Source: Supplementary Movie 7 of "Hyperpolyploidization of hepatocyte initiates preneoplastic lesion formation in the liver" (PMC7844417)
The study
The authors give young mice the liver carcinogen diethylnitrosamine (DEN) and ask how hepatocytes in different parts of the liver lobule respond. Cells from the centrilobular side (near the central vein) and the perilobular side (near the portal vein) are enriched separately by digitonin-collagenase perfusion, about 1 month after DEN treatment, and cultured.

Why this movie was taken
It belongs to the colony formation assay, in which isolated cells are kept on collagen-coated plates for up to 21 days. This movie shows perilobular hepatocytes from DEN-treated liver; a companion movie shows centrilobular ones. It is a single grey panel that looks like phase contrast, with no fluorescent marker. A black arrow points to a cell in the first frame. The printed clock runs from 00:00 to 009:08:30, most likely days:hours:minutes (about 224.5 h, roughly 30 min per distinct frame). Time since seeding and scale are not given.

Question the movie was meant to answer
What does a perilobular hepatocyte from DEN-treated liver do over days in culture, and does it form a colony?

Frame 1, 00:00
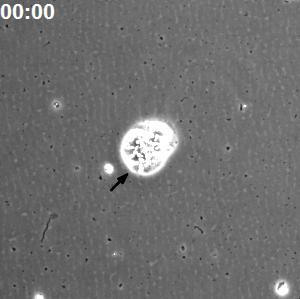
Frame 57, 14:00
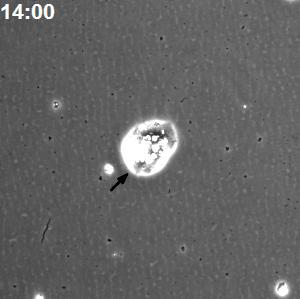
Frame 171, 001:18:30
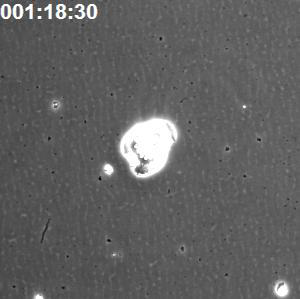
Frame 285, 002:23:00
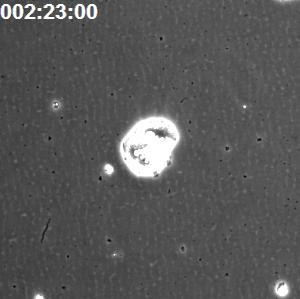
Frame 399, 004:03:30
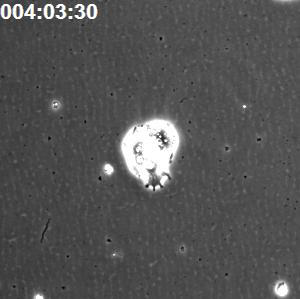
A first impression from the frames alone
A hepatocyte survives as a thick, poorly spread body for about eight days, then flattens late. Seen: the body stays strongly refractile with at most local footholds until about 196 h. Grey granular cytoplasm then opens broadly (frames 822-899), and the cell is still remodelling at 224.5 h. Known: viable plated hepatocytes commonly spread on collagen within about a day, and poorly anchored ones tend to undergo anoikis. Inference: the spreading programme is delayed or held back while survival signalling continues. Possible causes are low integrin engagement, high contractility, a damage-induced arrest, or slow deposition of the cell's own matrix. This intermediate state, alive but neither spread nor dividing, would be missed by a colony count, which scores it the same as a dead cell. The time since seeding is not given.

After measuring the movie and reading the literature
A liver cell body balls up, then reopens
One liver cell body from a carcinogen-treated mouse started out partly open, balled up after about 30 hours of filming, stayed small and mostly thick with brief partial openings, and partly reopened after about 200 hours without clearly becoming a colony.

This rests on one body in one film. No viability, adhesion or damage marker and no untreated film exists, so no cause can be tested.

The first reader saw a liver cell that stayed thick for eight days and then flattened, and read this as a spreading programme held back while survival signals continued. The pixels support part of that.

The late opening is real. The unsaturated share of the cell's core rises from 0.39 at 196-200 h to 0.78 at 212-221 h, and rises under all six cut-offs tried. A fixed bright object keeps its saturated area while the background halves.

The first eight days were not uniformly thick. For 28 h the core was 0.58 open, with grey cytoplasm and vesicles. At about 30 h it balled up within 2-3 h, to 0.22, with no step in sharpness or lighting. It then put out and withdrew footholds, with partial openings near 76, 93, 152 and 192 h. At the end it had no larger footprint than on day 4 (0.91-1.04 times over five thresholds). So the history is contraction followed by incomplete reopening, not a delayed first spreading. Against this, the late state is more open than the first day under every absolute cut-off, so a real late change remains possible.

In the companion film the marked centrilobular cell starts no more open (0.51 against 0.60, one cell each), does not ball up, and joins a colony. Yet 2 of 2 measured neighbours there stay rounded for about three days, so lasting roundness is not special to perilobular cells. Supplementary Figure 3b shows most perilobular cells spread by 36 h and one rounded nucleated body. That is near the reader's own refuting condition, though those cells sit in groups and may have had other medium.

The best reading is ordinary variation in one isolated hepatocyte body, or possibly a doublet (inference): two lobes appear at times, but only one nucleus-like ring is clear. The colony medium as written lists no serum, a plausible but untested contributor.

The paper uses the film only to illustrate few colonies, plotting about one perilobular colony per well. The nearest opened work shows unspread hepatocytes on soft gels, with collagen supporting survival. What is left is a single-body time course, for which I found no match. Following spread area in many cells from both zones, with and without DEN, would decide.

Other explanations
1. Delayed or held-back spreading with survival signalling (first reader), about 12 %. For: the late opening is the largest of the film under all absolute cut-offs. Against: partly open at 0-28 h, contraction at 30 h, and footprint no larger than on day 4 (0.91-1.04 times). Mechanism (integrins, contractility, arrest, matrix) untested.
2. Doublet or small aggregate whose roundness reflects cell-cell cohesion, about 22 %. For: two granular lobes around frames 309-411, dumbbell shape at 771-823. Against: one nucleus-like ring seen clearly (frames 857-891). Cell number not resolved.
3. Illumination, focus or display artefact, about 3 % for the late opening. Against: fixed-object control, six cut-offs, visible structure. For: background halves and sharpness proxies drift slowly.
4. Slow injury or death with surface blebbing, about 3 %. Against: lamella-like edges still change to the last frames. No viability dye. The paper says most hepatocytes died within 48 h in its sphere assay.

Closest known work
Nearest opened: PMC7345357 (passages). Mouse hepatocytes on soft gels stay unspread to 72 h, with collagen I supporting survival and aggregation, and spread on stiff gels. Same: poorly spread hepatocytes supported by collagen. Differs: soft substrate, 3 days, no DEN, no single-cell film. Left as new: only the time course in one body, i.e. contraction at 30 h and reopening after 200 h on collagen-coated plastic.
PMC7844417 (source, opened): spread PL cells at 36 h with a rounded one, spread non-colony CL cells at 21 days; no time course.
PMC4030890 (opened, passages): rat hepatocytes form long-lived round spheroids on moderately adhesive surfaces; aggregates, not one cell on collagen.
PMC3817248 (opened, passages): p53-p21 limits DNA synthesis in dense rat hepatocytes; concerns arrest, not spreading.
PMC5387414 (abstract only): small-hepatocyte colonies in long culture. Searches for delayed spreading or zonal spreading differences found no match, in open papers only.

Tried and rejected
Raw saturated fraction as thickness: confounded by halving background; replaced by an eroded core with fixed-object control, then repeated with six brightness cut-offs and five footprint thresholds. My earlier statement that the footprint ends about 4 % above day 4 holds only for background-relative masks; with absolute masks it is 1-9 % smaller, so no gain is claimed. Small left object as control: cut-off could not be met, zeros not used; the other object's relative-threshold area more than doubled, so relative cut-offs are biased. Duplicate frames: none. Frame-difference spikes near 112-114 and 185 h do not coincide with the 30 h or 200 h changes. Focus step at 30 h: none; slow drift of sharpness remains. Counting nuclei: not resolvable. Movies 1 and 4 as controls: already spread, different setup.

